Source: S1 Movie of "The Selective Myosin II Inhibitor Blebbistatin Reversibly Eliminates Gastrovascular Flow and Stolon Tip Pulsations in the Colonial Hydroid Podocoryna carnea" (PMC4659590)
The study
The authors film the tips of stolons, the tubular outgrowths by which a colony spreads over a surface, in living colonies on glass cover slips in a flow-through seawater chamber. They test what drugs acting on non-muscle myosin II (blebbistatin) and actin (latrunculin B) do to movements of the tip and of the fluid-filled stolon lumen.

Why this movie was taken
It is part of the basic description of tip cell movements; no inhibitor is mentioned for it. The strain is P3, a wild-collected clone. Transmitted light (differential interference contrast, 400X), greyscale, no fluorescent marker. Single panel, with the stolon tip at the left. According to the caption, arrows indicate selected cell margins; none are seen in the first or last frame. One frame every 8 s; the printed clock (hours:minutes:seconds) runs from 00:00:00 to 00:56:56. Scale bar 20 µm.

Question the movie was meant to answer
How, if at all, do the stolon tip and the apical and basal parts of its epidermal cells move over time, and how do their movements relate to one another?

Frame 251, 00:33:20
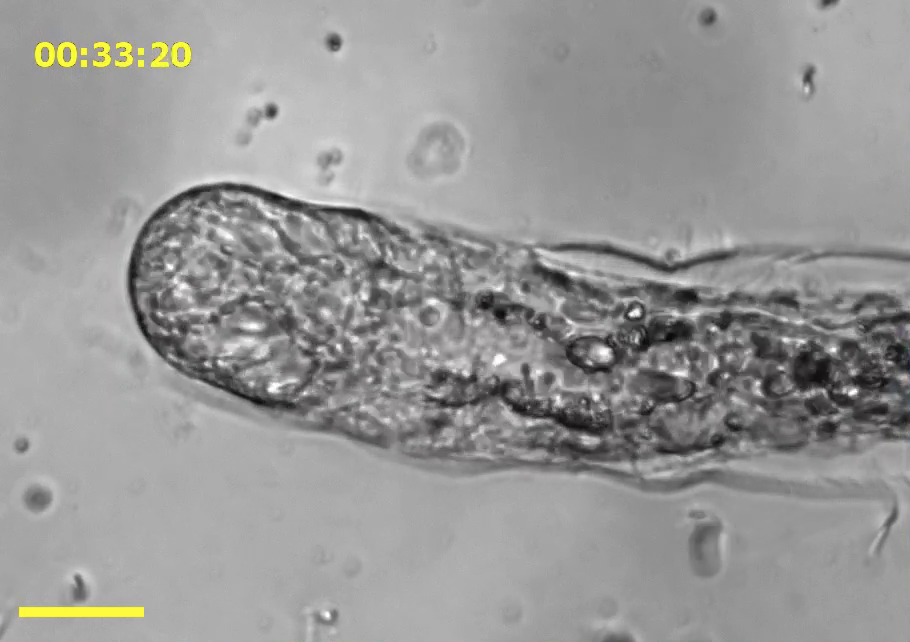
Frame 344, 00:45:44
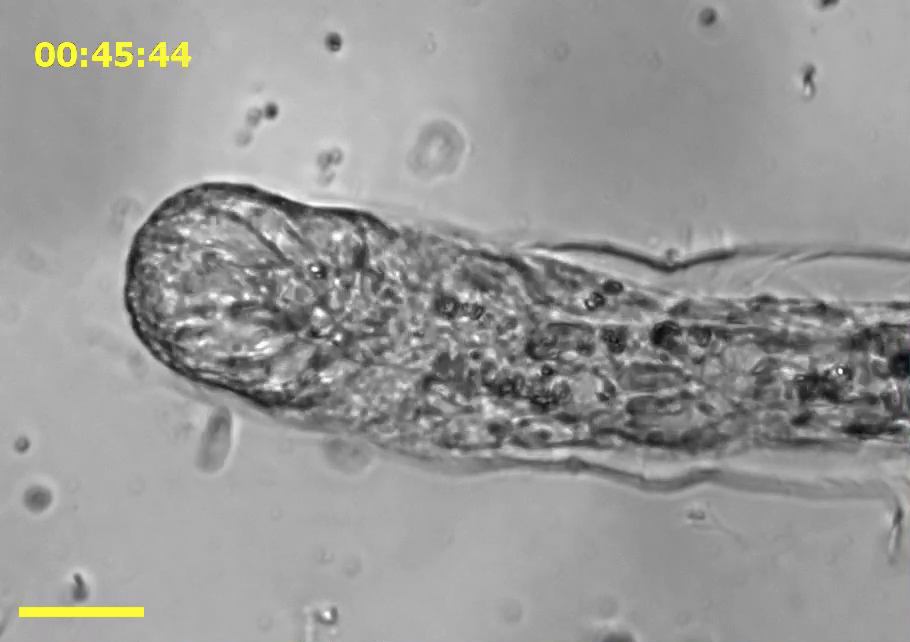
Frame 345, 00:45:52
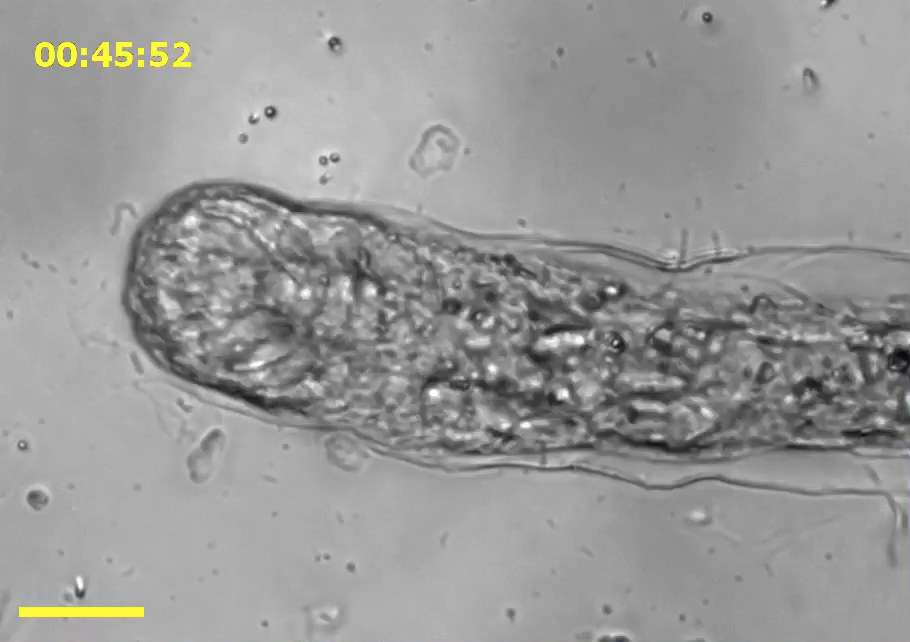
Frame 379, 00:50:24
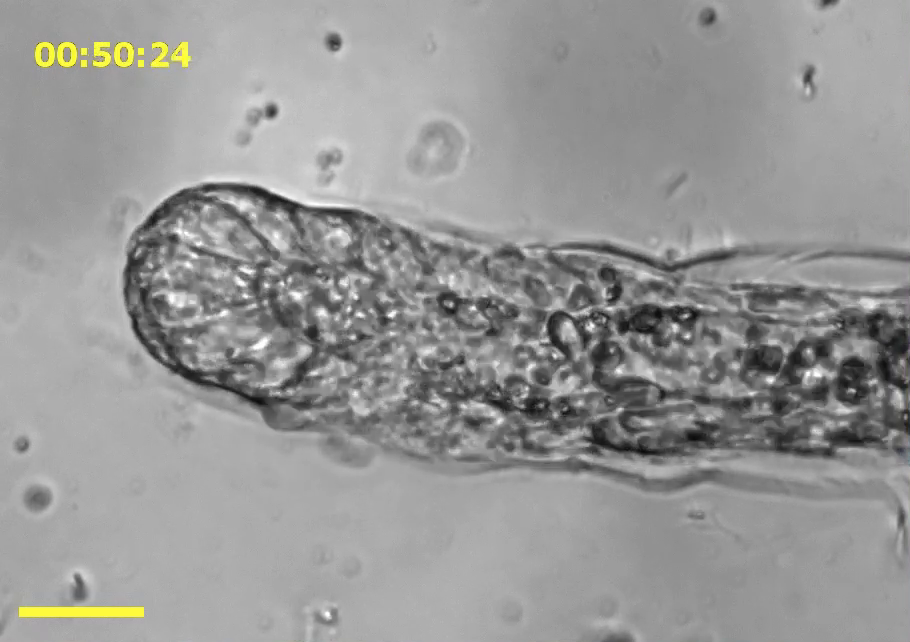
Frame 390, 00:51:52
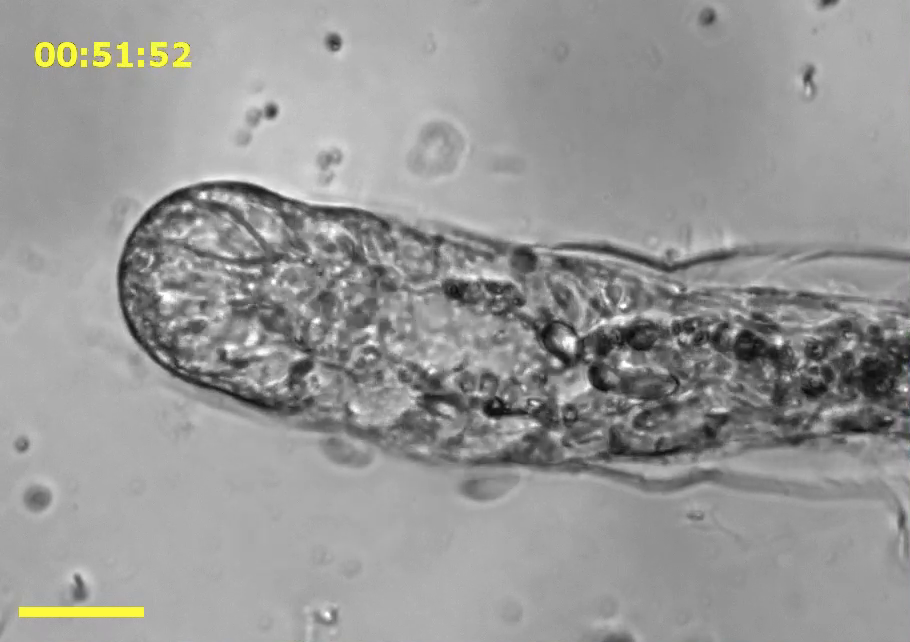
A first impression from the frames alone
The apex pulls back as the lumen behind it begins to reopen, then advances past its old position. Seen: the kymograph ahead of the starting apex shows repeated withdrawals near frames 240-248, 275-282, 311, 345-349, 380-384 and 411-415. Each is followed by re-advance, usually to a more forward position. Sheets at 00:32:32, 00:37:20 and 00:55:12 show the apex drawn back while a pale pocket is present or the stolon behind is refilling. Known: a passive pressure-driven tip should be pushed out by filling and relax on emptying. Inference: tip cells probably contract as filling begins, and the advance follows when they relax or yield. The filling may serve as a reset of the cap rather than as the direct push.

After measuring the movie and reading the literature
Stolon tip retreats as its fluid channel refills
In the later half of one film, a hydroid's growing runner pulled its tip back by up to about a micrometre in six of six cycles while the fluid channel behind it was widening and then advanced to a new forward position, but it hardly did so in the six earlier cycles, and another colony showed the opposite order.

What could not be tested comes first. No movie carries a pressure or contraction readout, and blebbistatin stops flow and pulsation together, so the cause of the tip's retreat stays open.

A hydroid stolon is a tube whose tip creeps forward in pulses while fluid enters and leaves its lumen. A passive balloon would go out on filling and back on emptying. The first reader saw the apex retreat as the lumen reopened, then advance further.

The observation holds in the frames named. S1 has 12 lumen cycles. In the last six the apex withdraws 0.4-1.4 µm and 6 of 6 times passes its earlier maximum afterwards. Most of the withdrawal falls in the widening phase: 20% of it is reached 24-40 s after 20% of the widening, 6 of 6. The apex maximum, however, lies at or just before that width mark, so the two start nearly together. Background is still, and three withdrawals are remote from the recurring defocused frames.

In the first six cycles the lumen opens equally and interior tip tissue slides back, yet the apex dips by 0-0.28 µm. Filling therefore does not oblige the apex to retreat.

Three other stolons, each a single case, disagree on order. In S4 (2 of 2 timed events) the lumen opens first and a scalloped front retreats some 25-45 s later. In S3, an isolated stolon, one timed withdrawal starts almost with widening, cells leave the outer sheath, return as the pocket peaks and stay forward as it collapses. In S2, 2 of 2 timed withdrawals accompany a narrowing lumen, and opening throws the apex forward, once by 4 µm in one frame. Blebbistatin nearly stops apex motion in S3 and reduces it in S2.

Emptying alone does not explain the retreats in late S1, S3 or S4. Active shortening is the likeliest reading (about 55%), but cap contraction and axial muscle cannot be told apart; the early turn of interior tissue, 12 of 12 cycles, favours the muscle. That filling is a reset and not a push is not supported: re-advance comes with an open pocket in 6 of 6 late S1 cycles, and S2 looks like a direct push.

The source paper plots tip and lumen side by side (Figs 5, 6) and calls them coupled, without a phase. The nearest paper, PMC3743812, says retraction is maximal when the lumen has emptied; S2 agrees, late S1 and S4 do not. That disagreement is what is left as new, and older hydroid papers I could not read may already hold it.

The deciding test is to inject or withhold fluid by pipette while tracing apex and lumen in many stolons.

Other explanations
1. Hydraulic push and recoil alone. For: S2, 2 of 2 timed events, withdrawal (frames 55-63, 111-116) with a narrowing lumen, then a jump forward on opening. Against: retreat during or after widening in 6 of 6 late S1 events, 2 of 2 in S4, 1 in S3; apex held after closure. As sole cause ~15%; as contributor to re-advance ~70%.
2. Axial gastrodermal muscle pulls the tip tissue back (a form of active shortening). For: interior tissue slides proximally in 12 of 12 S1 cycles, with its turn before half-widening in 12 of 12; axial fibres reach the tip. Against: the muscle is proposed to relax on filling; the scalloped front suggests local cell shape change. ~30%, inside the 55% above; not separable from cap contraction.
3. Passive shortening from lateral widening or volume conservation. For: near-simultaneous start in S1 and S3. Against: lumen narrows during withdrawal in S4 and S2; no clear withdrawal in six S1 cycles with the same lumen opening. ~20%.
4. Focus, drift or pump artefact. Against: stable background, three withdrawals away from defocused frames, same movement in three other movies. <5%. Partial entrainment of the rhythm by the pump is not excluded: onset phase against half the 67.5-frame interval drifts 0.31 to 0.79 but is nearly steady (0.73-0.79) in the last four cycles.

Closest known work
PMC3743812 (opened), nearest: same animal; citing older work (its ref. 16) it says 'maximal extent of retraction occurring when the stolon lumen has emptied', proposes that axial muscle relaxes on filling and gastroderm shortens on emptying, and proposes contractile adherens-junction rings at the tip. Left as new: in late S1 (6 of 6 withdrawals) and S4 (2 of 2) the retreat comes during or after widening, and the apex is held after closure. S2 (2 of 2) agrees with the published order.
PMC4659590 (source, opened): same pulsations and drug effects, no order given.
PMC4567339 (opened in passages): nutrient transport; no tip-lumen timing in those passages.
PMC10512838, PMC4892489, PMC8664257: search results only, not opened.
Classical papers by Hale, Wyttenbach and Beloussov could not be read and may contain the sequence.

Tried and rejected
Whole-movie cross-correlation: not above circular-shift surrogates and opposite sign in the two halves. First width tracker jumped between edges, replaced by a gap-darkness proxy. Dome-width test of focal-slice change failed because the edge finder locked on the crop boundary. Threshold apex failed in S4, replaced by a local-texture edge checked by eye. A fixed 24-40 s delay as proof that filling comes first was dropped, since apex maxima coincide with the 20% width mark. S3 post-drug segment left the rotated crop; S2 and S4 post-drug segments were not timed; the opening withdrawal of S2 and two of three in S3 were not timed frame by frame.

